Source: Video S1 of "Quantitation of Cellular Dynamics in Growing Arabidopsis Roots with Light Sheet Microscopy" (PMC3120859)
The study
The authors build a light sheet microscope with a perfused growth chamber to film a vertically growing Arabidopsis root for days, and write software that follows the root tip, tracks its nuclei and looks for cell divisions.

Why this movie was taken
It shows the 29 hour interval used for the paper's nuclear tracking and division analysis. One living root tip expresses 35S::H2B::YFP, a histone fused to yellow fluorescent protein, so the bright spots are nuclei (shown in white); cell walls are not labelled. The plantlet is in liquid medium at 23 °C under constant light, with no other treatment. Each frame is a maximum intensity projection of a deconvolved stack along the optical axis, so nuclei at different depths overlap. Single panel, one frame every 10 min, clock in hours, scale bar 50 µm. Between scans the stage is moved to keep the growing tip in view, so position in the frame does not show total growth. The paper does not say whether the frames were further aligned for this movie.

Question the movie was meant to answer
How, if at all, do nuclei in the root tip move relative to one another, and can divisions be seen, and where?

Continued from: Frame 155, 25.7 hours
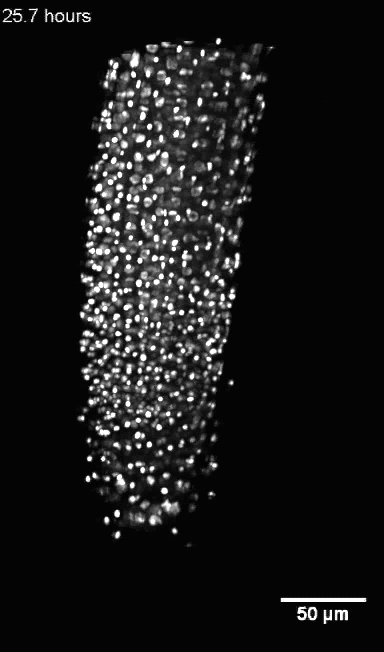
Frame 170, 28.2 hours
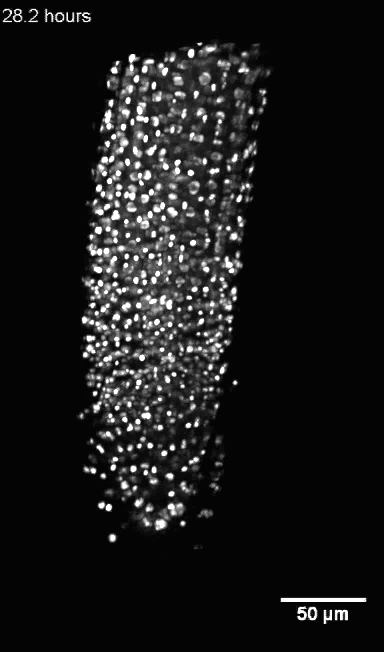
The root cap is probably loosening at its very tip too, on the flank opposite the newer peeling site. Two neighbouring cap nuclei there move roughly 5–7 µm outward and 8 µm shootward relative to the terminal cap, while a nucleus just ahead of them keeps pace. The gap between them and that nucleus widens from about 10 to 18 µm. At the early free-cell rate they would have lagged by over 100 µm, and even with slower growth a free cell should lag more, so their cells are most likely still tethered; slight tilting of the tip could explain part of the shift.

At the newer peeling site, the nucleus stays just off the flank and slips only about 2 µm shootward, so its peeling has slowed while its tether seems to hold.

The outermost cap nuclei look whole from 26.5 to 27.7 hours, but only a fragment remains by 28.2, again more likely clipped than shed.

Meristem extension has fallen to about 1% per hour, with almost no separation within about 100 µm of the tip. No daughters separate in this interval, but near its end, about 145 µm behind the tip, a nucleus with a dark centre becomes a compact, slightly tilted bar at 28.0–28.2 hours, probably a metaphase plate.

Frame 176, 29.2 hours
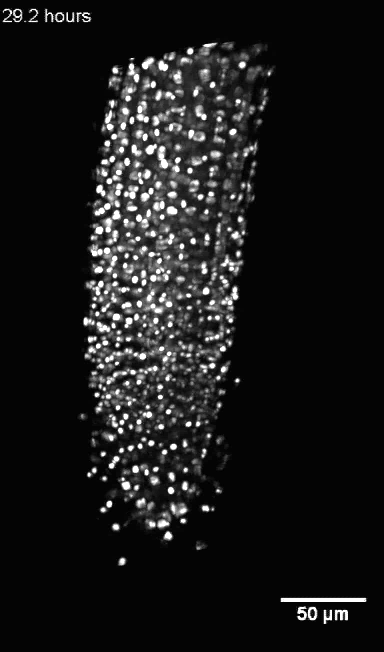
A cell in the meristem divides even as growth there nearly stops. The tilted bar about 145 µm behind the tip has split by 28.3 hours into two chromatin sets about 5 µm apart along the file; they round up and are roughly 6–8 µm apart by 28.7 hours. Meanwhile the meristem extends by only about 0.6% per hour, the lowest since the movie began, and a bright nucleus about 100 µm behind the terminal cap hardly shifts against it.

The cap cells opposite the newer peeling site now swing back together, which suggests they are loose but still linked by their walls. The leading nucleus falls back about 6 µm relative to the terminal cap, mostly by 28.8 hours, while the pair behind it rearranges by 28.3 hours and then holds. Their gap shrinks from about 18 to 12–14 µm, so the widening I read as loosening was at least partly reversible movement.

Two nuclei come into view ahead of the terminal group, one first as a sliver at 28.3 hours that is whole by 29.2. The oldest cap cells were therefore probably clipped, not shed.

The newer peeling nucleus moves only about 1 µm outward and 1 µm shootward, so its tether holds.

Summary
The root tip makes cells in its meristem, covers them with a cap, and moves forward as older cells lengthen shootward. From 0.0 to 4.2 hours, shed cap cells fell behind the tip at roughly 45–50 µm per hour, probably near the root's growth rate, though unequal speeds show that medium flow contributed. Throughout, the terminal cap largely kept its layout while meristem nuclei drew apart behind it and cells divided.

Meristem extension changed over the day: under 1% per hour at first, 4–5% from about 5 to 9.5 hours, near 3% until 17 hours, about 1.5% from 18.5 hours and 0.6% at the end.

The lateral root cap kept loosening. Two cells peeled off one flank and were gone by 4.8 hours. A strip lifted from about 5 hours, stayed tethered while swinging, lost its linking nuclei by 19.0 hours, and its last visible nucleus faded by 21.7 hours. Another cell loosened from 22.7 hours and remained beside the root at 29.2 hours. Cells at the tip often disappeared and returned, more likely clipped by the recorded volume than shed.

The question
Yes to both parts. Nuclei move apart mainly along the root. Within about 80 µm of the tip they barely separate; farther back, separation rises steadily with distance, so extension is spread along the meristem. At its fastest, nuclei 100, 150 and 200 µm from the tip fell behind the cap by about 1, 3.5 and 5.5 µm per hour. Sister nuclei move much faster: after division they go from 3–6 µm apart to 6–10 µm, mostly within half an hour. Peeling cap cells also moved outward.

Divisions can be seen. More than 20 nuclei condensed, often into a transverse bar lasting one or two scans, and then parted along the file. All lay about 100–220 µm behind the tip, in the meristem. The clearest runs from a plate at 3.0–3.2 hours to two parallel bars at 3.3 hours and flattened daughters by 3.7 hours. Most fell between 3 and 14.2 hours; only about six were traced later. Overlap in depth hides many, so this is a minimum. Some bars were misleading: those at 0.0 and 22.3 hours were neighbouring nuclei side by side.

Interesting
1. Cap cells seem to peel as linked strips. The flap kept up with the root for hours, swinging in and out, so walls may separate in stages. In other work cap cells near the tip are shed as a package [PMC11556792]. I am fairly confident of the tether, less so of its nature. A wall or membrane marker, with wall-loosening mutants and perfusion stopped, would test this.

2. The flap's nuclei faded in turn from about 18.8 hours, and the last became compact at 20.0 hours before fading by 21.7 hours. This could be programmed death with chromatin breakdown, but movement in depth could look similar; my confidence is low to moderate. A viability dye, a cell-death reporter and mutants lacking the death-associated nuclease BFN1 would distinguish them.

3. Meristem extension rose about fivefold and then fell about sevenfold, and traced divisions became scarcer as it fell. I am confident of the change in extension, moderately so of the drop in divisions, since image quality also varied. Recovery from mounting, then light stress or ageing in the chamber, could explain it. Repeating with lower light doses, with root length measured independently, would test it. Shed cells passed fastest when meristem extension was lowest, so meristem stretching alone does not set that speed.

